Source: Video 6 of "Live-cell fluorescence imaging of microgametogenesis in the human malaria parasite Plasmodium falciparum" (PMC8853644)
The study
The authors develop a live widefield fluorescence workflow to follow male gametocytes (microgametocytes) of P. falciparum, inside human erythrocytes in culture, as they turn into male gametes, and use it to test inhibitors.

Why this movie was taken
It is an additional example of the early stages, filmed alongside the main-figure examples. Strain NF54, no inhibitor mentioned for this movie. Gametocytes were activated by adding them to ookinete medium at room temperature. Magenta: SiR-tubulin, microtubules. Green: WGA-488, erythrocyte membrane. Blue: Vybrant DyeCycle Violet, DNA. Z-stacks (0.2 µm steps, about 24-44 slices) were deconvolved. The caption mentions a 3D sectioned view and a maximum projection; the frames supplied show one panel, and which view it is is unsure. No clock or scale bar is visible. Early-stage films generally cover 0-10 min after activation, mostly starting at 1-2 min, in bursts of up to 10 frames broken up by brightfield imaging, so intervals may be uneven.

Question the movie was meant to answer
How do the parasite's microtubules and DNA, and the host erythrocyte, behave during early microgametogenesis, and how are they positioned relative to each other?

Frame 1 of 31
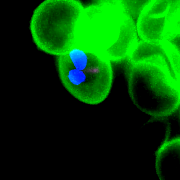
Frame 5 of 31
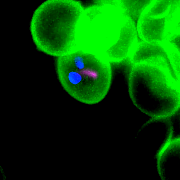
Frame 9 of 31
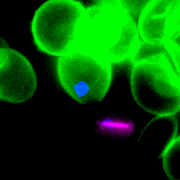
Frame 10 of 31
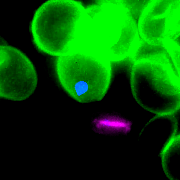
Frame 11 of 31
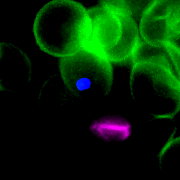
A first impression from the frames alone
DNA strand links the DNA leaving beside the rod to the mass left in the host. Seen: in frames 1-5 two DNA lobes meet at the base of the SiR-tubulin streak. In frame 7 a tapered strand runs from a round mass inside the host, through the opening, to DNA beside the rod outside. By frame 8 the strand is gone and the DNA is in two separate places. Inference: either a co-infecting parasite stayed behind, or the gametocyte's nucleus or chromatin was stretched and partly lost during egress. The streak's origin at the junction of both lobes keeps the second option open. Loss of nuclear DNA at egress would yield gametes with incomplete genomes. Smear of a moving nucleus during sequential channel and z acquisition is a strong alternative for the strand itself.

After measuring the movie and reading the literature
DNA spot left behind as malaria parasite exits
In one filmed male malaria parasite leaving its red cell, a DNA spot stays behind and a DNA streak joins it to the escaping parasite in one frame; the streak may well be a moving nucleus blurred across a slow image stack, but that could not be tested.

The test that would decide this, looking at the separate z-planes with a membrane or nuclear-envelope marker, could not be run. What follows is one event.

A male gametocyte about to leave its red cell has two touching DNA lobes and a short spindle. As it leaves, one compact DNA body stays in the host, and for 1 of 31 frames a blue strand joins that body to the DNA going out. The pixels confirm this: one 431 px object in frame 7, two objects in frame 8, and the retained body still there in frame 31.

The strand is weak evidence for a torn nucleus. Frames in this burst are 5 s apart, and the stated acquisition implies a stack fills most of that time. The tubulin rod moved 20-31 px between these frames. A moving nucleus would be recorded at successive positions at successive depths, and the image would draw it as a streak along the exit path. Brightness dips where the strand meets the retained body, as with abutting objects. The rod is also longest in frame 7, 34.8 px against 27-28 px at half maximum. But that check is inconclusive: the excess over frame 8 is under 2 px at the lowest and highest thresholds, frames 8 and 9 also follow large moves without comparable stretch, and the strand is slightly narrower than the DNA in frame 8. Squeezing through the opening may contribute. I put transit plus smear at about 55%.

The movie misleads on one point: DNA beside the rod fades to nothing by frame 11. The less clipped S1D merge shows a large diffuse DNA mass in the escaped cell at 02:20, and two masses persist in the DNA row to 07:38. The escaped cell kept DNA.

The retained body's identity is open. A second parasite or other DNA object is the simplest reading, but none was identified. In 2 of 2 other movies with egress, S3 and S5, the host is left without DNA. Against this, S2 shows one segregating nucleus as two lobes beside a spindle, so partial loss remains possible.

The source paper shows the event in S1D without remark in the passages read. S1D's DNA-only panels at 02:15-02:30 appear, by eye, to repeat earlier panels and contradict their merge. Nearest outside work describes pore egress, and its passages I read do not describe DNA left in the host.

The observation is right; the broken-chromatin reading is possible but unlikely, and untested.

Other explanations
(1) One segregated nucleus was stretched at the opening, tore and left a lobe behind, about 20%. For: touching lobes with the streak at their junction, continuous blue in one frame, narrow strand, retained mass shifting toward the opening from about (79,77) to (88,81) in frames 7-9 with a pointed tip. Against: 0 of 2 other egress movies, neck dip, 5 s sampling of a moving cell, and continued axoneme assembly, which does not exclude partial loss. (2) A real chromatin or membrane tether between two distinct bodies, about 10%: nothing here separates it from (1). (3) The retained signal is DNA in an overlapping cell or debris at another depth, with a smeared nucleus passing it, about 15%. For: loose blue bodies occur in S3 and S5, and green at the mass falls to near 0 late in the film. Against: it lies in the host outline in frames 1-10 and shifts while a neighbour cell stays within 0.2 px. (4) The retained mass is purely a rendering artefact: rejected, since the S1D merge and later DNA panels show it.

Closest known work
Nearest opened: PMC8853644 itself, whose S1D shows this same event without remark in the passages read. PMC5824807 (opened, passages): P. berghei egress through a pore; same route, but the retrieved passages describe membrane vesicles left behind, not DNA. PMC9338275 (opened, passages): 4D imaging of P. falciparum gametogenesis with full and partial egress; retrieved passages describe no DNA left in the host. PMC10719364, PMC10470552, PMC12222016, PMC10199041 (openings only): genome organisation or segregation in male gametes, not loss at red-cell egress. Left as possibly new: one unexplained retained DNA body. Searches gave no direct match, but titles and abstracts would miss incidental reports of doubly infected cells.

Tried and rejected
Neighbour-cell registration in green was steady to 0.2 px, so frame drift does not make the strand. Total loss of DNA from the escaped parasite, as the movie suggests from frame 10, was rejected with S1D. Comparing lobe intensities to decide which lobe stayed was abandoned: blue is clipped, fades through a display threshold and overlaps magenta in frame 6. The retained mass lies nearest the lower lobe, which is only suggestive. Rod length as a test of motion smear was inconclusive: it supports smear at half maximum, 150 and 200, but barely at 100 and 240. Z-interleaved and channel-sequential acquisition could not be told apart.

